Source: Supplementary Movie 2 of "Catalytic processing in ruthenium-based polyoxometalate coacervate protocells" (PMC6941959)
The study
The authors build synthetic, non-living cell models from coacervate micro-droplets made of a polycation (PDDA) and ATP, treat them with polyoxometalate anions, including a ruthenium-based catalyst (Ru4POM), and test their chemical activity.

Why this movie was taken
It follows a 7x7 array of coacervate droplets, which have no membrane at the outset, held on a PEGylated glass coverslip. The droplets were first positioned by acoustic standing waves; the supernatant was exchanged for water, the acoustic field was switched off, and a mixture of phosphotungstate (PTA) and Ru4POM (7:1 molar ratio) was injected from one side of the chamber, so that it reaches the droplets by diffusion. The injection side relative to this view is not stated, nor whether these droplets contain the enzyme horseradish peroxidase, as in related experiments. Brightfield, no fluorescent marker. Frames were acquired every 10 s over 30 min; the label reads 120x speed. Scale bar 100 µm. The label box hides the top-left droplets at first, and the picture is darkened at the end.

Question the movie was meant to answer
What happens to the droplets' appearance, size and spacing over time after the polyoxometalate mixture is added, and is it the same across the array?

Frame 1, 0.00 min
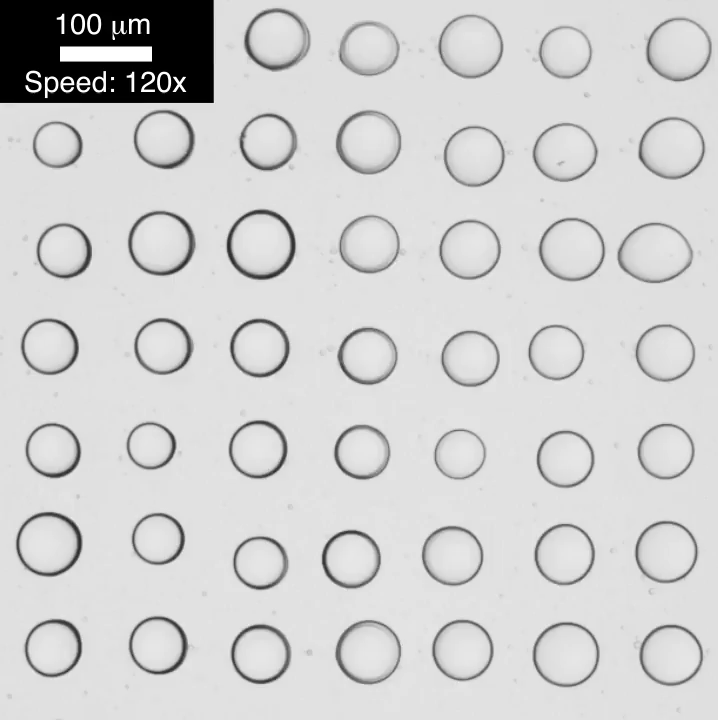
These are non-living protocells: droplets in which the polycation PDDA and negatively charged ATP hold each other in a dense, water-rich liquid, separated from the surrounding water by an interface but no membrane. Such a liquid lets small molecules in and concentrates many of them. The polyoxometalates now diffusing in are large, multiply charged anions that should compete with ATP for PDDA. In related work, phosphotungstate builds a PDDA-rich skin at the droplet surface and converts the coacervate into a membrane-bound vesicle with a watery interior; Ru4POM adds catalase-like activity, splitting peroxide to release oxygen. The experiment asks how that conversion unfolds, and whether it spreads from the injection side.

For now the droplets look like intact coacervate. Each has a uniform interior and one smooth boundary, visible through its refractive-index step, with no inner shell or vacuole. Most are about 55–75 µm wide and remain separate at roughly 110 µm spacing without the acoustic field, so the surface probably holds them. One oval droplet at an array edge suggests pinning or a recent, incompletely relaxed fusion. Boundaries are heavier on one side of the array, which may reflect contact angle or illumination; this frame alone cannot show that polyoxometalate has arrived there.

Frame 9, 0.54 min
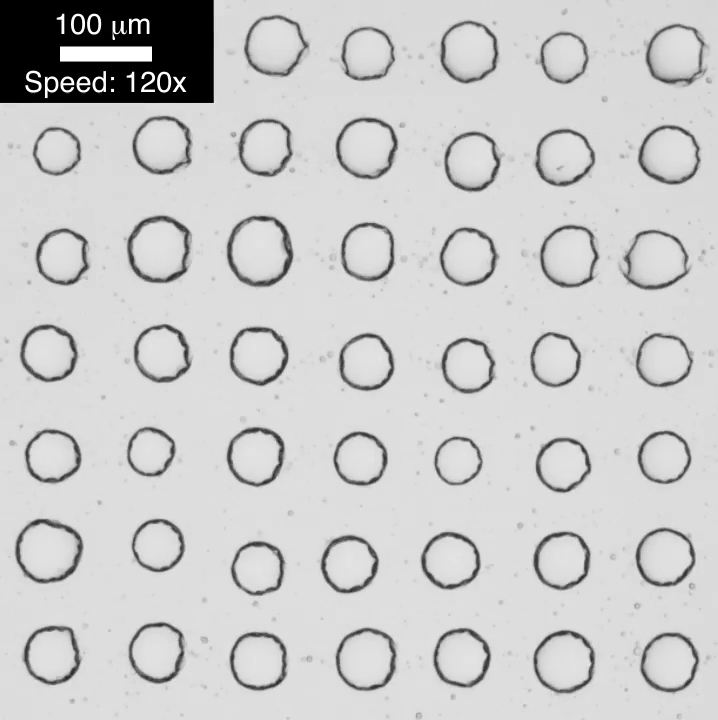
The droplets are acquiring a solid-like skin. Within about half a minute their smooth boundaries become dark and scalloped, and surface tension would quickly erase such corners on a simple liquid. Phosphotungstate and Ru4POM have therefore probably reached the whole array and are crosslinking PDDA at the surface, displacing ATP. Small flats and dents appear first, mostly on the same flank of many droplets, then spread around the rims. That shared polarity hints at polyoxometalate arriving from that side, though residual flow could also contribute: the whole array shifts together by about 7 µm, mostly in the first ten seconds, with its spacing kept.

Droplets on that side narrow by about 5–8% and those in the middle by 3–6%, almost all within the first ten seconds and before the rims buckle much; the far side hardly changes. Concentrated phosphotungstate is known to collapse such droplets osmotically (PMC6658542), so water loss could explain this. But the droplets that narrow are the ones whose boundaries were faint and then darkened, so they may instead have rounded up from a flatter shape on the glass, or come into a different focus. The oval droplet pulls in from its tips, leaving folds of apparent skin or pinned material, and becomes less elongated.

Fine particles between the droplets become about three times as numerous, perhaps because polyoxometalate precipitates PDDA in the water. Droplet interiors remain uniform, without vacuoles.

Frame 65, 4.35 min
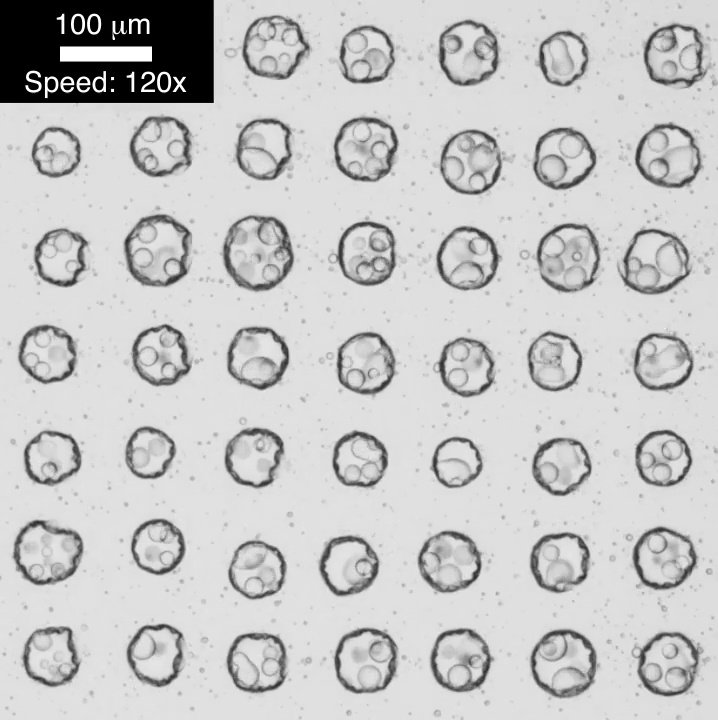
The skinned droplets are now hollowing out from within, as watery compartments form inside the coacervate. For about the first 2 minutes the skins only thicken and buckle further around uniform interiors. At about 2.0–2.2 min, small vacuoles appear on one side of the array, many near the rim, and they then become fewer and larger, reaching roughly 15–35 µm, which suggests fusion as well as growth. The same multi-compartment stage is known for phosphotungstate alone, where water entry is attributed to displaced ATP that cannot leave through the skin (PMC6658542); that is the likely cause here too. Oxygen bubbles are less likely: no peroxide is mentioned, and the outlines are faint for gas.

Vacuoles start on the side of the array toward which the early dents faced, and the far side lags by about half a minute, supporting polyoxometalate arrival from the dented flank. On the leading side most droplets re-expand by roughly 3–10%, so the early narrowing was transient, and their dents pop outward, including in the oval droplet. The skin is therefore still flexible. Far-side skins stay more crumpled, and spacing holds. Fine particles keep accumulating between the droplets, to nearly three times the number at half a minute.

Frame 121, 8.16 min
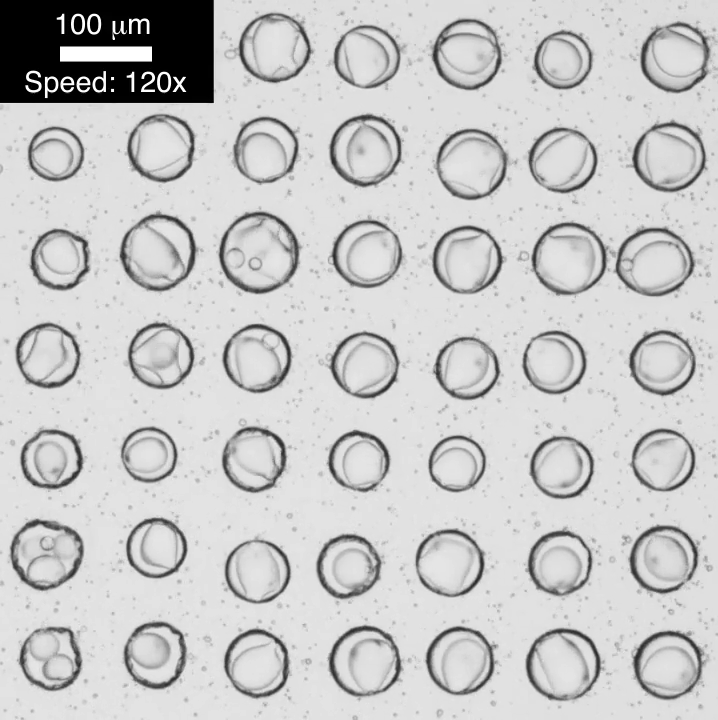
Each protocell is now turning into a hollow vesicle, as its vacuoles fuse into one large watery lumen and it swells until the skin is taut. By about 6.3 min most droplets on the leading side hold a single main lumen, and over the whole interval most protocells on both sides widen by roughly 8–13%, with many scallops smoothed into near-circles. Osmotic water entry, driven by ATP and counterions released from PDDA, probably inflates the skin. The widening slows during the interval, perhaps as the lumen dilutes its solutes or skin tension rises.

The inner contour is probably the boundary between lumen and remaining coacervate; related work describes a coacervate layer beneath the membrane (PMC6658542). Fusion leaves it angular, and in many droplets it then rounds slowly, suggesting a viscous layer pinned to the skin in places.

The far side lags in vacuole fusion by one to several minutes, more than the earlier half minute. At one far corner, two droplets remain crumpled with several vacuoles, and the largest droplet also still carries small vacuoles beside its lumen, so a wider coacervate body may take longer to clear. Centre-to-centre spacing holds, so gaps narrow only through swelling.

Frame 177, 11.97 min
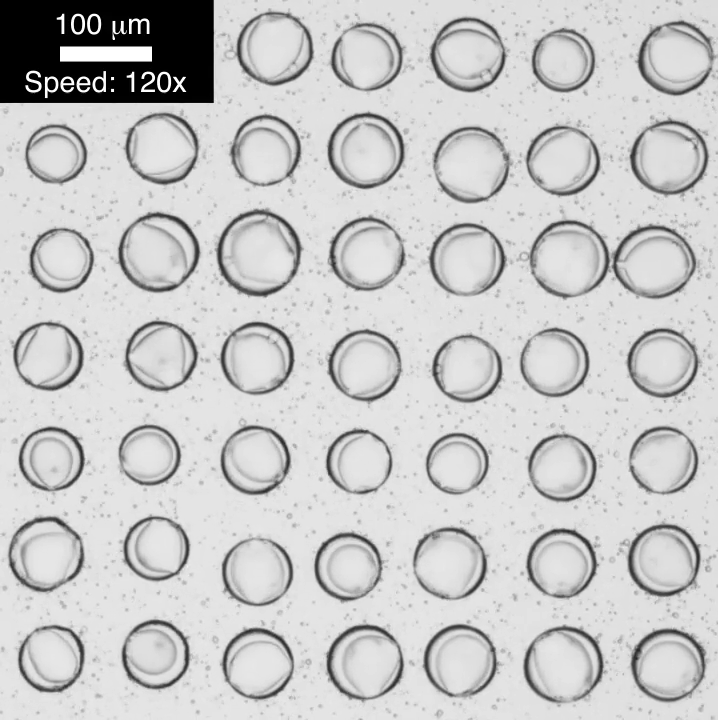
Every protocell now has a single main lumen, and the far side has nearly caught up. In the two lagging corner protocells, one completes vacuole fusion by about 8.4 min; the other keeps a small vacuole beside its lumen until about 11 min. Most remaining crumpled skins smooth out. The coacervate layer is still separating water, however: in a few protocells on both sides, small new vacuoles appear and grow inside it after the main lumen has formed, and some of them remain.

Most protocells on both sides widen by a further 6–9%, gradually and with no obvious burst. Because many were already smooth, unfolding alone cannot supply the extra surface: the skin is probably stretching, or gaining PDDA–polyoxometalate material from the coacervate beneath. Continued osmotic water entry remains the likely driver.

Some inner contours round up and the coacervate layer thins, but it stays lopsided and in places angular, consistent with slow flow and local attachment to the skin. The oval protocell swells without becoming round, so its skin seems to hold its shape. Centres stay put; its gap to its neighbour roughly halves, without fusion. Fine particles between the protocells continue to increase.

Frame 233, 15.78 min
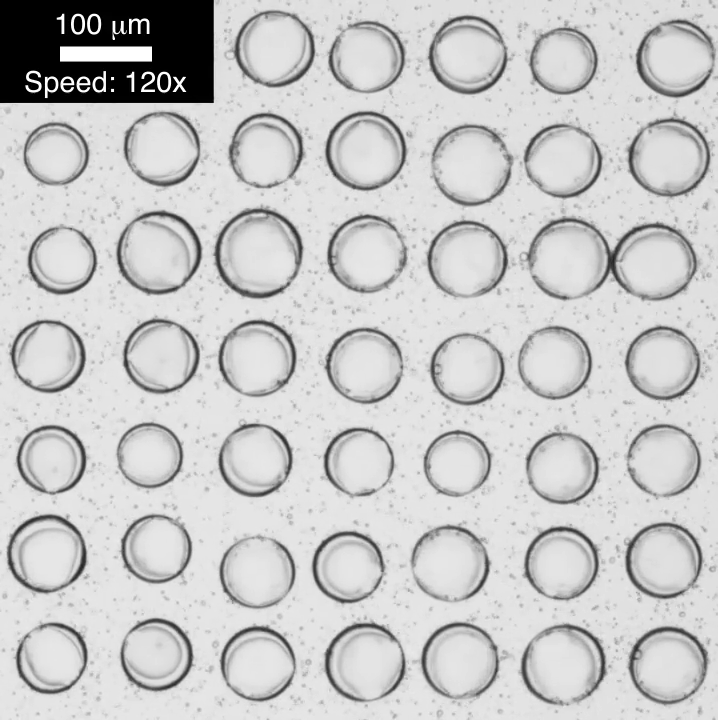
The protocells are still inflating: most widen by roughly 5–7% on both sides, only slightly less than in the previous interval, and many are now about 70–95 µm across. If they are near-spherical, each interval since 4.35 min has added about the same volume of water, so most of the apparent slowing in width comes from spreading that volume over a larger body. Entry per unit of skin is falling only gently, as expected if the lumen dilutes its solutes or skin tension rises. No skin visibly bursts.

The lumens grow faster than the outer skins, so the coacervate layer thins. In many protocells the inner contour rounds and nearly merges with the rim. The layer is probably spreading over a larger surface, and may also be losing PDDA to the skin. A few protocells keep thick, lopsided or pointed remnants, so conversion remains uneven. The small vacuoles that had formed late in the coacervate layer fuse with the main lumens.

One central protocell has grown over a small round body that lay outside its rim early on; it looks like a vacuole but is more likely a droplet on the glass.

The oval protocell swells until it appears to touch its neighbour. Both outlines survive without fusion, as expected of solid-like skins rather than bare liquid interfaces.

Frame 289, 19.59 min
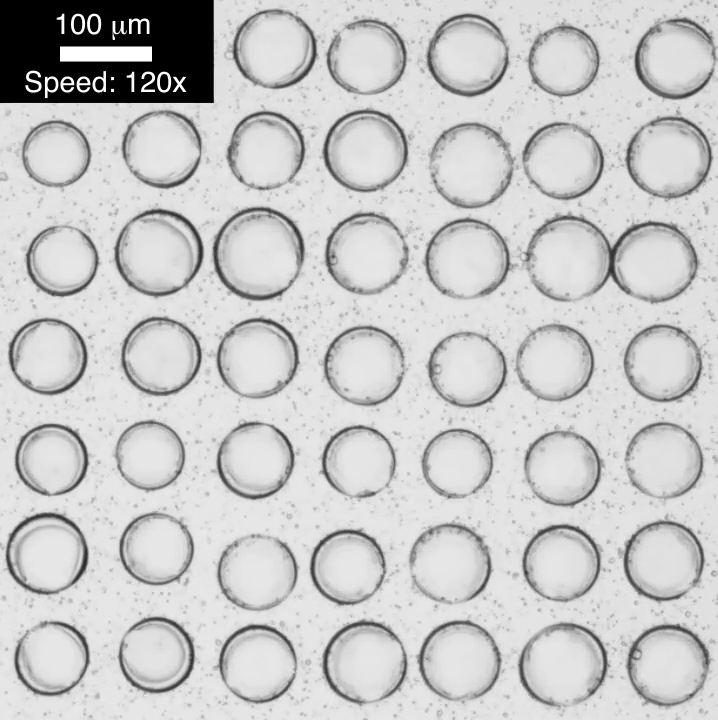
The protocells keep inflating at about the same pace as in the previous interval: most widen by another 4–6%, roughly 15% in volume if near-spherical, and reach about 74–99 µm. The volume gained is again close to that of earlier intervals, so osmotic water entry probably continues through a skin that stretches or gains material. No skin visibly bursts.

Beneath the skin, the residual coacervate still flows. Several pointed or straight-edged lumens round out as their thick wedges thin and the inner contour approaches the rim. Small lumps become visible along many rims. They match the fine particles between the protocells in size, so they are probably particles gathered at or caught under the swelling edge, though patches of coacervate or folded skin could look similar. A few protocells keep a broad inner layer, so remodelling remains uneven.

The oval protocell widens more across its short axis than along its long axis, becoming rounder; its inherited shape is not fixed. Contact with its neighbour may restrict lengthwise growth, yet the two still do not fuse.

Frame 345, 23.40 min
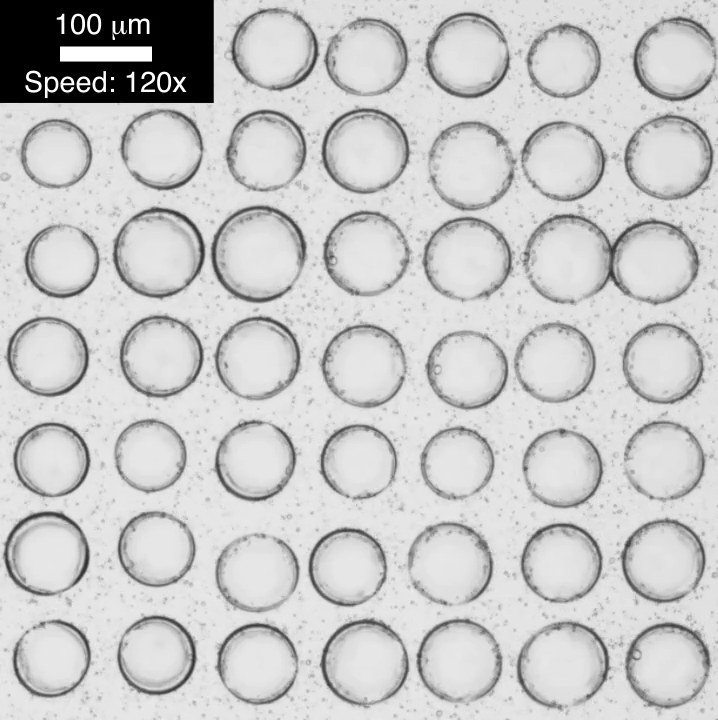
The protocells are still inflating, but more slowly: most widen by about 3–5% on both sides of the array, reaching roughly 76–103 µm. The estimated volume gain per interval also starts to fall, so water entry itself is now weakening, probably as the osmotic drive is diluted or skin tension rises. The expansion is smooth and no skin visibly bursts.

The residual coacervate keeps redistributing. Several pointed lumens become nearly circular, and thick wedges thin to narrow crescents as the lumen extends toward the skin, though a few protocells keep a visibly lopsided layer. Small lumps become more distinct just inside many rims. Some stay in place while the rim moves out past them and others shift with it, so particles on the glass and material attached to the skin may both contribute. A larger round body that lay just outside the oval protocell's neighbour now overlaps its rim as that protocell swells.

The touching pair swells with both outlines intact. The oval protocell gains little length, probably because contact constrains it. Centres barely move, so the gaps elsewhere narrow through swelling.

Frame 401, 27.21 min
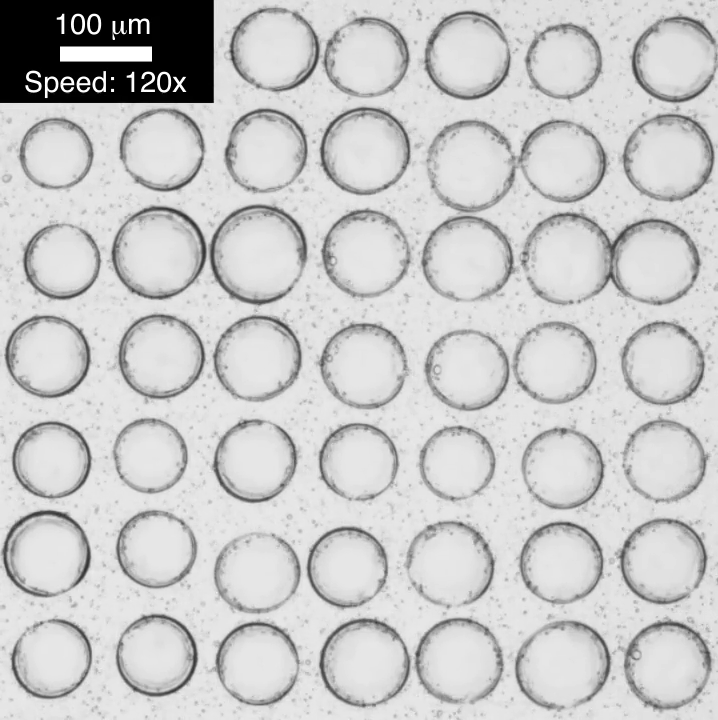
The protocells continue to inflate, but more slowly: most widen by about 2–4% on both sides of the array, to roughly 79–106 µm, and the estimated volume gain falls again. The osmotic drive is probably weakening as the lumen dilutes its solutes, or meeting more resistance from the skin, but they have not yet reached a steady size. The swelling stays smooth and no skin visibly bursts.

The remaining coacervate keeps thinning. In the protocells that still had a thick or lopsided layer, the lumen extends outward and its contour nearly merges with the skin, so the layer is probably being stretched over a larger surface, with some PDDA perhaps joining the skin. Small lumps stand out more clearly along the rims; particles of similar size fill the gaps outside, so they need not be broken-up coacervate.

Several larger round bodies hardly move while the rims advance slightly beyond them, which favours objects held on the glass over vacuoles carried by the skin. The touching pair remains unfused, and several other neighbouring pairs have narrowed their gaps to about 4–6 µm by swelling, with their centres essentially fixed.

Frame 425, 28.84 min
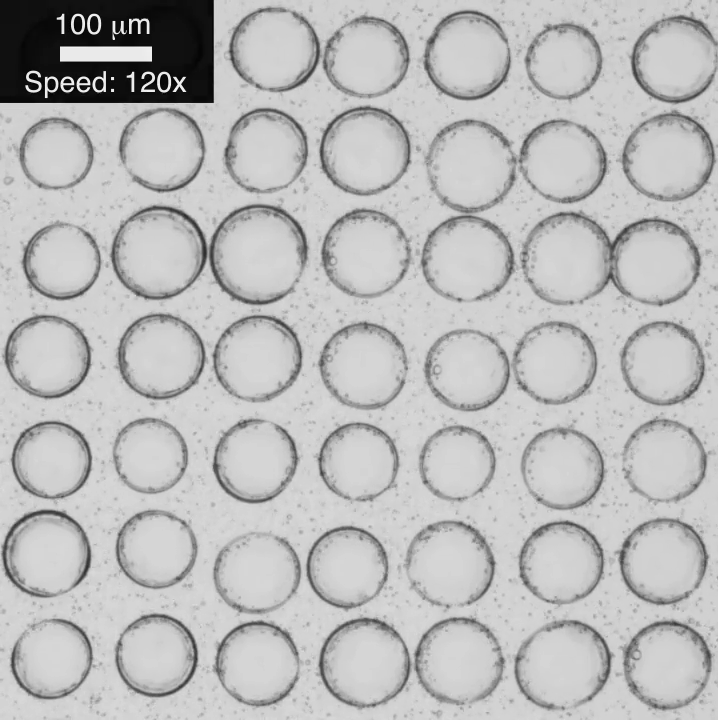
The protocells have changed very little in this short interval, but they have not stopped inflating. Most widen by about 1–2% on both sides of the array, close to the limit of what can be measured and roughly the same rate as in the previous interval. Water is therefore probably still entering slightly faster than solutes and skin tension can offset it, with no steady size reached. The overall darkening is the movie's fade-out and says nothing about polyoxometalate uptake.

The skins stay smooth and intact, each around one large lumen, and the rim lumps and residual inner contours hardly alter, so redistribution of the remaining coacervate is now slow. The touching pair keeps both outlines, and centres stay fixed while the narrowest gaps close slightly further.

By the end, the conversion looks much the same across the array: the early difference between sides affected mainly its timing, while size and the thickness of the remaining inner layer still vary between individual protocells.

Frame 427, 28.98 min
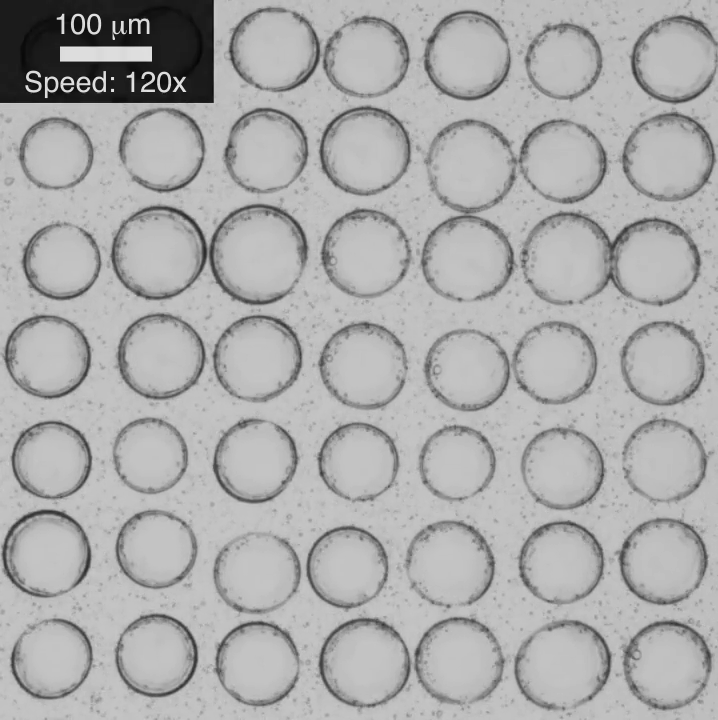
The protocells do not visibly change over these eight seconds. At the recent swelling rate of about 1–2% in width over 1.6 minutes, they would widen by only about 0.1%, too little to detect here, so the unchanged outlines do not show that osmotic water entry has stopped or that a steady size has been reached. The further dimming is still the fade-out, not polyoxometalate uptake.

The skins remain smooth and closed around single large lumens, and the residual coacervate and rim lumps keep their arrangement. The touching pair still has two separate outlines. No protocell bursts, collapses or shifts, so the skins are holding whatever internal pressure remains. Two protocells show faintly through the fading label with rounded outlines like their neighbours, suggesting that they swelled similarly, although their interiors cannot be judged.

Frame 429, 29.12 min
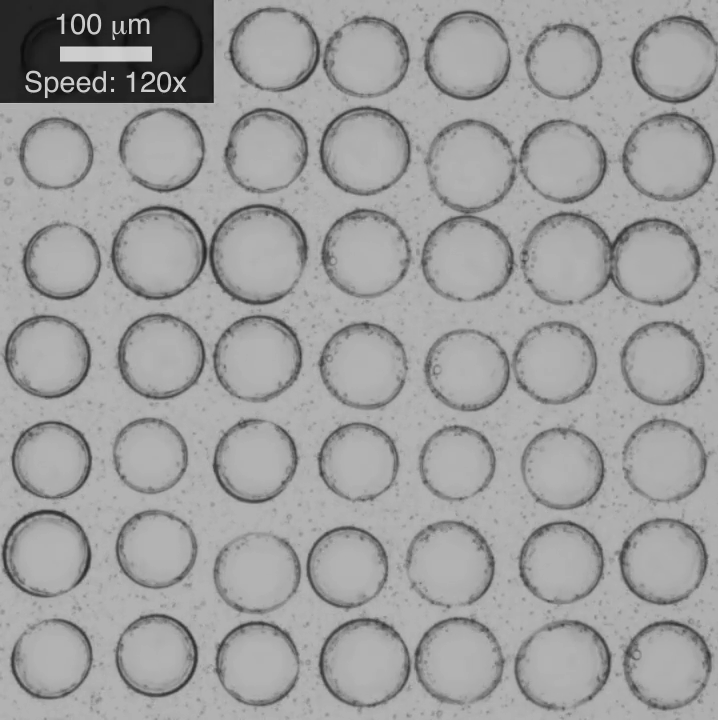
The protocells again show no measurable change over about eight seconds: each skin stays closed around one large lumen, and the thin residual coacervate and rim lumps keep their arrangement. Any continuing osmotic swelling would be too small to see in this time, and the interval contains at most one new exposure, so the stillness neither establishes a final equilibrium nor excludes slow leakage. The firmer evidence that skins hold is the smooth swelling, without visible bursting, over the preceding minutes. The continued darkening is still the fade-out rather than a chemical change.

The touching pair keeps two separate outlines, as expected if crosslinked PDDA–polyoxometalate skins, rather than liquid interfaces, are in contact. The two protocells beneath the label are slightly easier to make out; their rounded outlines look similar in size to those of their neighbours, which supports, without proving, that they swelled in the same way.

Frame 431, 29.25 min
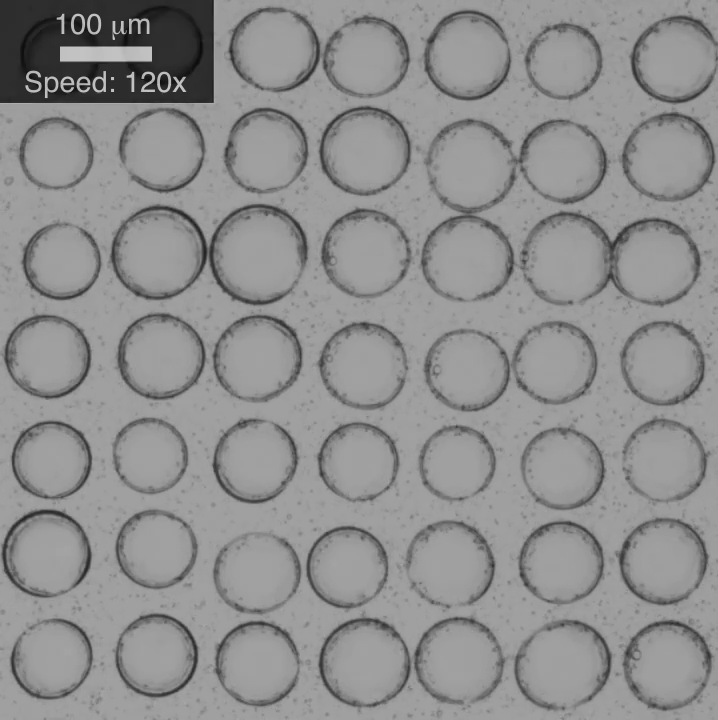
The protocells do not visibly change: each skin still encloses one large lumen, and the thin residual coacervate and rim lumps stay in place while the movie's fade-out continues. These eight seconds are shorter than the 10 s between acquisitions, so they contain at most one new exposure, and the stillness says almost nothing about whether osmotic water entry has ended.

The touching pair keeps two outlines, and the narrow gap between the two largest protocells stays open. The two protocells under the label remain rounded and similar in size to their neighbours, so they probably inflated the same way, though their interiors still cannot be judged.

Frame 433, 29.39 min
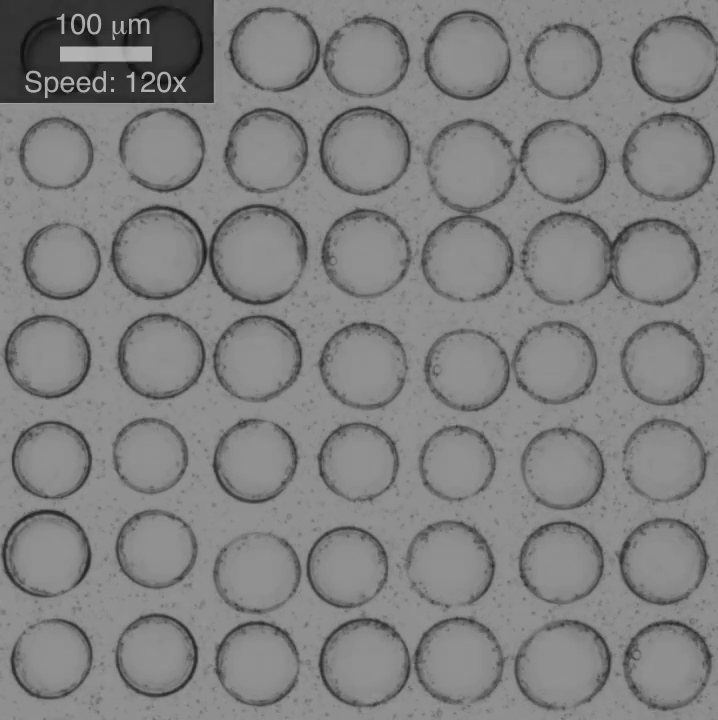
The protocells show no detectable change. Each skin still encloses one large lumen, with the thin residual coacervate and rim lumps in the same places, and the only difference is the continuing fade-out. At the last measurable swelling rate, these eight seconds would add only about 0.1% to the width. The stillness therefore fits slow osmotic water entry as well as a steady size, and cannot tell them apart.

The touching pair keeps two outlines, and the narrow gap between the two largest protocells remains open. The skins have so far kept neighbours separate even where swelling has brought them together. Differences in size and in the thickness of the inner coacervate layer also persist between individuals, so the array shares the same hollow, skin-bound form without being uniform in detail.

